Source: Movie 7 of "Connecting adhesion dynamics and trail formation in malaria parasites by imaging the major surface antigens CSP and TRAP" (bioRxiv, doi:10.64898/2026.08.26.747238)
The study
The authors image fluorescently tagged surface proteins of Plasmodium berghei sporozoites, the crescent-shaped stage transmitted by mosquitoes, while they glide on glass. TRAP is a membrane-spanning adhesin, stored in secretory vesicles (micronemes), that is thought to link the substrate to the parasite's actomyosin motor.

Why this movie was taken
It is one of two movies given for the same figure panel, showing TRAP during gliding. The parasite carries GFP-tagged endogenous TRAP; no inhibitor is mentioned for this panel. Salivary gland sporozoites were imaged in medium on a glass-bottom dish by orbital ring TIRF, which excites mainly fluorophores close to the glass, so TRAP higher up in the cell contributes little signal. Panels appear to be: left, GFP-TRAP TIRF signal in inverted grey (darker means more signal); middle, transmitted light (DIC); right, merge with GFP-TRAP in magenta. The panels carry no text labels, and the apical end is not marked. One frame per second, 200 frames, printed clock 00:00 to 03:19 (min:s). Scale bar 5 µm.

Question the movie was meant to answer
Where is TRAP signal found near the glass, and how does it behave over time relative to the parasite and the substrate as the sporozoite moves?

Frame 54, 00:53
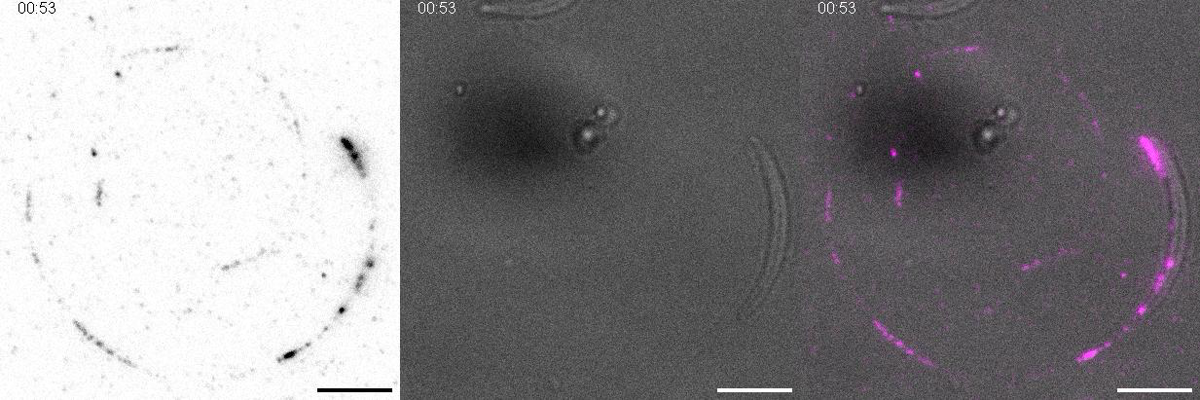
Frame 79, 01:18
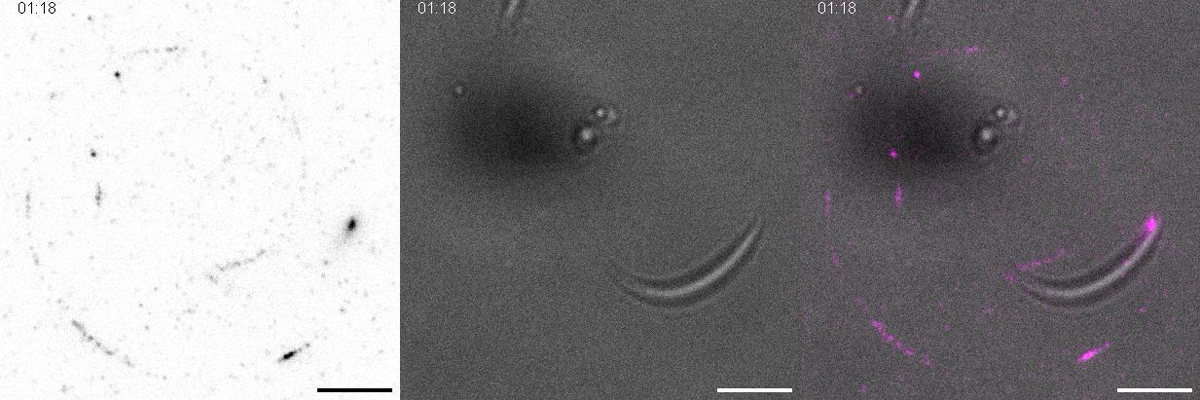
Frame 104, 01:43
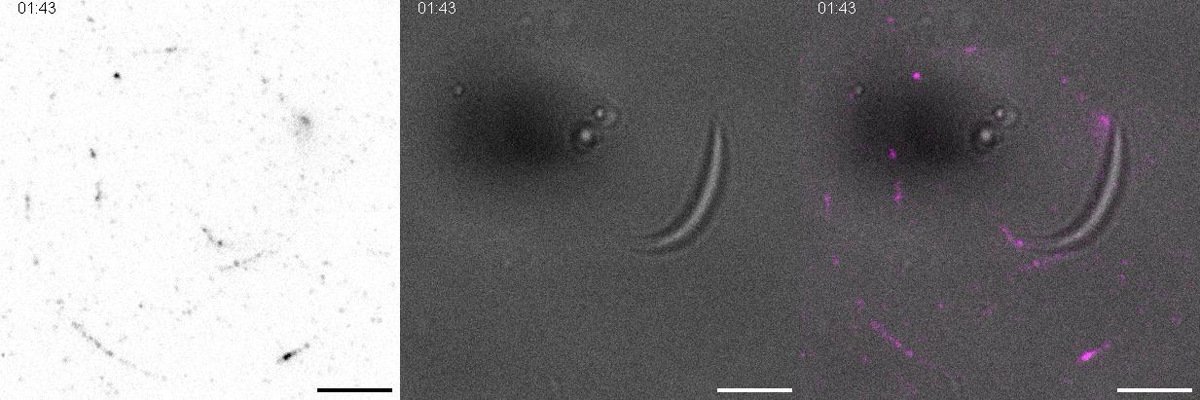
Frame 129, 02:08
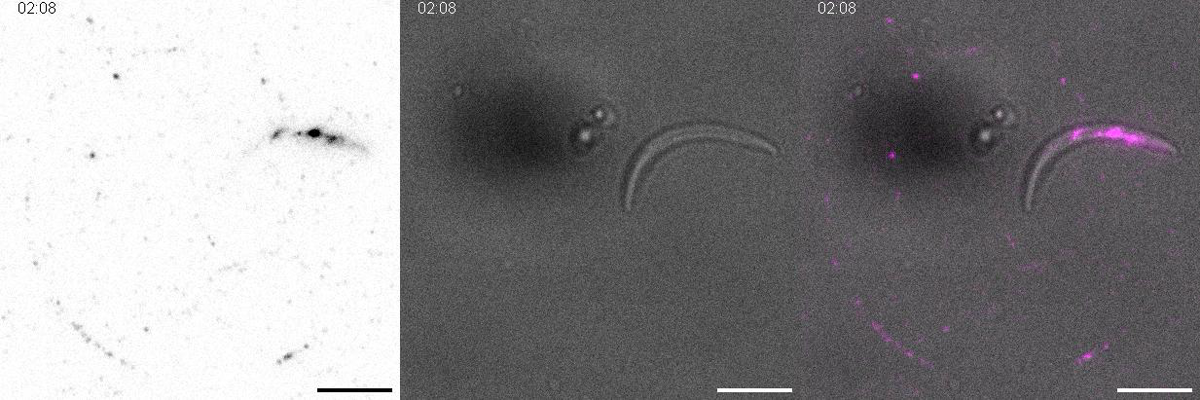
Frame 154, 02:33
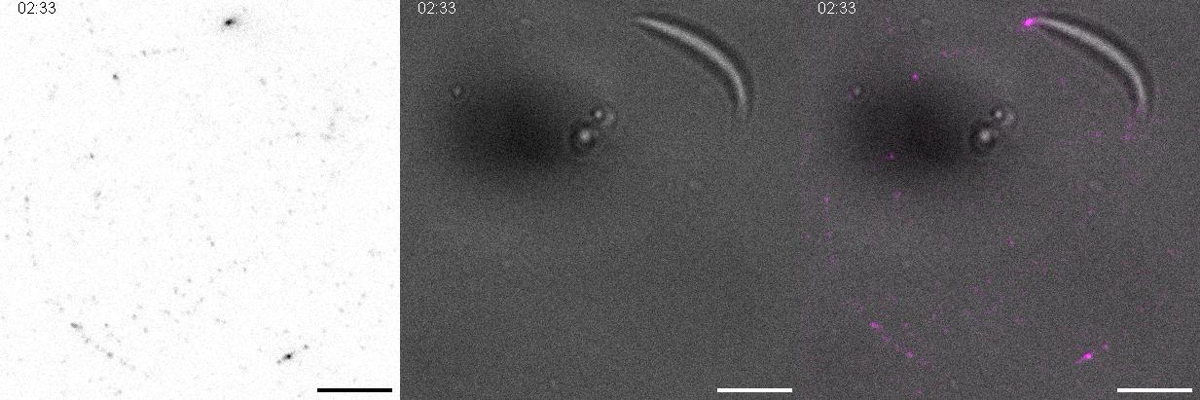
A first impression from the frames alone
The tethered cell looks S-shaped before it flips, which suggests out-of-plane twist. Frames: at 01:48-01:59 the DIC outline looks sigmoid, with the tail end and front end bent in opposite directions. It lies in time between the crescent at 01:43 and the mirror-image crescent at 02:05. A flat, rigid crescent seen edge-on should look straight or bent one way, so the note's edge-on explanation is incomplete. Inference: the cell has built-in three-dimensional torsion, or its tail is held on one face while the body rolls, storing twist that could help the flip. Established: sporozoites move with a preferred handedness, so a chiral body is plausible.

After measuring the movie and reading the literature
Lifted malaria parasite shows a non-flat body
In one gliding malaria sporozoite, both times it stayed lifted with an S-shaped outline the S had the same hand, which a flat crescent cannot give from any angle; whether the twist is built in or forced by its attached tail is untested.

The test that would settle this, the midline of untethered or motor-inhibited sporozoites in 3D, could not be run. What follows rests on one cell.

A Plasmodium sporozoite is usually drawn as a flat crescent. In Movie 7 the cell lifts with its tail on the glass and looks S-shaped for about 20 s: a crescent at frame 104, an S at 105-123, the opposite crescent from 125. A second S follows at 138-143. Its two halves curve in opposite directions, for example +0.096 and -0.176 per um at frame 112 (SE 0.012). Because a hooked tip can mislead a cubic fit, the ends were also cut by 15%: opposite signs remain in 14 of 17 S frames and in none of 7 comparison frames. One side becomes weak, so the bend sits toward one end. Other lifted frames, 78-103, show no sign change.

This supports the reader's first step. A flat arc cannot project to an S, so the body is not planar in these frames. One rigid helix fits nine frames better than one flat arc, 0.09 against 0.147 um RMS. A flat body with a bent tail was not fitted, so the helix is not proven.

The cause is untested. The S has the same hand in 2 of 2 episodes, as a built-in helix predicts, but that agreement has an even chance by luck, and both involve tail contact. The stored-twist idea has no support: the S does not build up over frames 111-122. It is not excluded either. I put built-in torsion at about one half and tail-imposed bending at about two fifths.

It does not replicate firmly. In Movie 6, the one other testable cell, 2 of 14 tilted frames show opposite signs, without trimming, in frames that look like a straight front with a hooked tail. A drug-treated cell in Movie 15 is S-like while flat on glass, by eye with the opposite hand, which shows that bending in plane also occurs.

TIRF puts the tail, and weakly the front, nearest the glass in the first S; the second is barely above background. Right-handedness would follow only if the image is not mirrored, which Methods do not state.

The paper does not describe the shape; Fig. 4C shows only early gliding, and Fig. 6B an uncommented sigmoid cell. Sporozoite chirality is in print (PMC12884444) and ookinetes are known corkscrews (PMC4286792). Kudryashev 2012 could not be opened. This is a new case of a known kind.

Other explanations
1. Elastic bend or twist imposed by the attached tail (about 42%, including twist stored for the flip, about 8%). For: tail signal on the glass during the first S (52 against 6.8); inflection weakens when ends are cut; sporozoites can bend in plane (movie 15, by eye). Against, weakly: the S is steady over frames 111-122 (a3 -4.5 to -5.2 px) and has the same hand during the change to the mirror curvature and during the return. Roll direction was not measured, so this does not exclude it. Specific to stored twist: no build-up before the flip.
2. Tracing, defocus or cubic-overshoot artefact (about 5%). For: untrimmed fits do give opposite signs in hook-ended frames such as 134 and 136. Against: trimming, two midline definitions, and the S seen by eye.
3. Flat rigid crescent seen edge-on (below 3%): cannot give an inflection, and fits worse.

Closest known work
PMC4286792 (passages opened), nearest: ookinetes have a conserved left-handed corkscrew body by FIB-EM, matching their path; it also says cellular asymmetry likely underlies chiral sporozoite motion. Same: twisted zoite body. Differs: another stage, fixed cells.
PMC12884444 (passages opened): sporozoites are curved and chiral, with right-handed 3D paths. Same: cell chirality. Differs: no body-midline torsion in the passages read.
PMC8033522 (passages opened): helical sporozoite tracks in gels and chiral architecture with bent polar rings. Differs: paths, not midline shape.
PMC12019134 (opened): no matching words.
PMC4116596, Kudryashev 2012 (could not be opened): may already describe the shape.
Left as new: only the live view of a non-planar, same-handed body in one lifted sporozoite.

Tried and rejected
- Edge-on flat crescent: rejected.
- Drift and repeated frames: excluded.
- S as unique to the flip to mirror curvature: rejected, it returns at 138-143.
- Movie 6 as a second confirmed cell: withdrawn; 2 of 14 tilted frames, untrimmed, hook-ended.
- a3 sign alone as a sign of torsion: not relied on. A tilted flat arc can also give it, and it is positive in the opposite-curvature frames 128-132.
- DIC brightness as a height gauge: did not follow fitted height.
- First helix fit had a poorly converged frame; redone with more starts.
- Other lifted phases of this cell (frames 78-103) were tilted but showed no sign change.

